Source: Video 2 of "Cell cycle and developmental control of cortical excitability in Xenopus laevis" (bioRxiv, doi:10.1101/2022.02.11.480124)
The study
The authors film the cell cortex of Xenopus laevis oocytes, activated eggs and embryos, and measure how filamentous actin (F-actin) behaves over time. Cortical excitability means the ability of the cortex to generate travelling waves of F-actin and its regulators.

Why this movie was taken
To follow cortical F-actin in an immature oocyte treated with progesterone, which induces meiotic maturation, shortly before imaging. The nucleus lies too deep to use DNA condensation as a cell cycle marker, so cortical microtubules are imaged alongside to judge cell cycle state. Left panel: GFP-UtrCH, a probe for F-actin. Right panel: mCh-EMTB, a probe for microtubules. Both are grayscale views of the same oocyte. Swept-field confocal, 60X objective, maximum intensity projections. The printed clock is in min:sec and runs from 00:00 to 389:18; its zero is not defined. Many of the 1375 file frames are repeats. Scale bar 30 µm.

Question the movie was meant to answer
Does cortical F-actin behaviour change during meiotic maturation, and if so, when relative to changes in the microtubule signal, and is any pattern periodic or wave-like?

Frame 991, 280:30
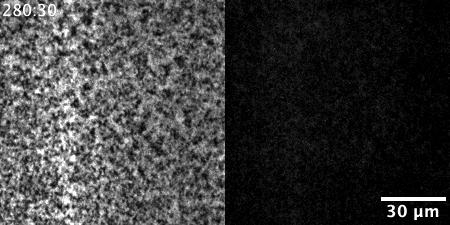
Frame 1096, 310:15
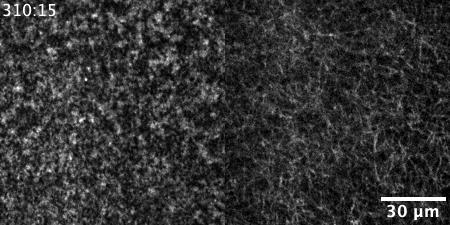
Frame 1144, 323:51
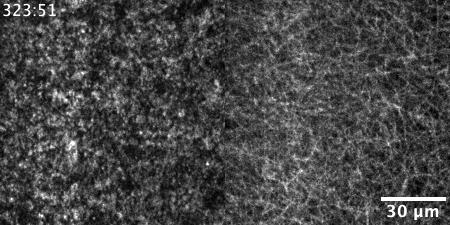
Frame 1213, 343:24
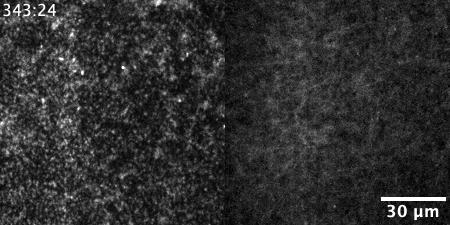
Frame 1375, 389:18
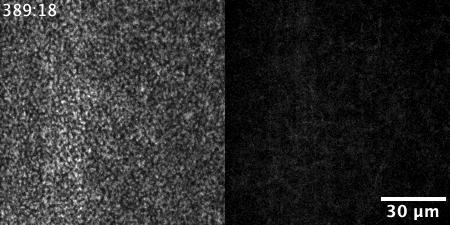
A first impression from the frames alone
Short window of restless, micrometre-scale F-actin patches between the two M-phase-like states. Seen: as EMTB filaments return near 300 min, the bright static actin layer breaks into patches a few micrometres wide. These change between 51 s images, lose their pattern within 2-3 min, and are gone by about 346 min along with the microtubules. Earlier measurements put local fluctuation at about 70%, against about 19% in the preceding state. Inference: the dip in Cdk1 activity between meiosis I and II may briefly make the cortex excitable, before fertilisation or activation. Waves are not shown, because 51 s images cannot resolve a rhythm of about a minute.

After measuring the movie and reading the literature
Egg-surface actin turns restless between two meiotic divisions
In the one maturing frog egg filmed, the actin layer under the surface is steady in both meiotic M-phases but turns over quickly for about 45 minutes between them, a real change that the authors had already reported and plotted.

The source paper already reports this finding, and the movie cannot test its proposed cause: there is no Rho or Cdk1 probe, no untreated control, and 51 s sampling. What is here is one event in one maturing Xenopus oocyte.

In meiosis I the cortical actin is bright, riddled with stable dark holes and almost still; successive images correlate at 0.92. At 297 min it dims, microtubule filaments reappear at 300 min, and the actin breaks into micrometre-scale patches. Correlation falls to 0.67 at 311-320 min and 0.46 at 330-341 min, then returns to 0.71 in meiosis II, with microtubules and restlessness collapsing together at 343-344 min. The change appears in 9 of 9 tiles of the field. Drift, noise and microtubule bleed-through do not explain it.

Three measurements narrow the first reader's account. Raw amplitude rises only about 1.6-fold, the normalised measure nearly threefold. Pattern memory is 3.8 min early in the window and 1.65 min only later. Late-G2 memory, before microtubules are lost, is 3.1 min, so restless actin is not peculiar to the gap.

The excitability idea is plausible. Meiosis-II oocytes are steady and activated interphase oocytes are rhythmic in both movies opened (2 of 2), and starfish work links meiotic exit to release of Rho signalling from Cdk1. But I found no spectral peak and no travelling signature. That negative proves little: known activated-oocyte waves give a clear peak at 10 s sampling and none in 3 of 3 subsamplings at 50 s. Unstructured actin turnover is about as likely as weak excitability.

The authors describe 'a large increase in dynamic actin following exit from meiosis-I', call it suggestive of excitable dynamics, and decline to claim waves. Figure 1B-B'' plots the same window, peaking near 338 min. They also report no periodic signal in maturing oocytes despite high-time-resolution imaging. Supplemental Figures 1 and 2 give only the method and the microtubule stage marker.

What remains is slight. The actin pattern may begin loosening 17-20 min before microtubules return, again in 9 of 9 tiles, but the drift is gradual, its onset depends on the threshold, and similar values occur early in meiosis I. One cell cannot settle it. The observation is real; the discovery is the authors'.

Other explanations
1. Non-excitable actin turnover, unstructured and without Rho pulses: about 50%, not excluded. The late-G2 restlessness supports it.
2. Actin stirred or patterned by returning microtubules: about 10%. Against: UtrCH-EMTB spatial correlation -0.02 in the window. Microtubule removal was not tested.
3. Drift or lateral flow: about 2%; best shift is zero. Focus: image sharpness is steady from 268 to 295 min; brief axial motion later is not excluded.
4. Dimness or noise: <2%; MII is about as dim (64 v 64-71) yet steadier, and the noise-insensitive lag-4/lag-1 ratio still falls to 0.20-0.33 in 9 of 9 tiles, while white noise added to MI frames leaves it at 0.92.
5. EMTB bleed into UtrCH: rejected for the window. The nearly empty EMTB panel does share pattern with UtrCH in MI (0.45-0.54), so EMTB mean is a poor onset clock there; visible filaments are better.
6. Culture time or phototoxicity: about 3%; the cortex steadies again at 343 min. No untreated control exists.

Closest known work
Nearest: source preprint 10.1101/2022.02.11.480124 (opened): same oocyte, window, effect and tentative reading. Left as new: only the decorrelation times and the gradual early loosening.
PMC9206115 (passages opened): Ect2-loaded starfish oocytes show Rho waves at polar body emission that subside between MI and MII; immature Xenopus oocytes are normally quiescent. Same general process; different species, Rho probe, added Ect2. In this frog oocyte turnover instead grows until the microtubules go.
PMC5636809 (passages opened): starfish contraction wave at MI exit driven by release of RhoA signalling from Cdk1; supports the Cdk1 inference, but is one large-scale wave.
PMC4905281 (passages opened): review; Rho and F-actin waves are normal in frog and starfish oocytes and embryos.
Bement 2015 (PMC4849138 tried, not available): known only through the source's citation.

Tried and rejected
Repeated frames (none decoded); drift; noise, spatial scale and tile dependence; bleed-through into UtrCH; focus step at 280 min (sharpness steady); quadrant order of onset (310-312 min in all four, no resolvable sweep). Travelling ring and spectral peak: not found, but uninformative because the same tests miss known activated-oocyte waves at 50 s sampling. The raw max-min spike near 300 min is the global dimming, not patches.

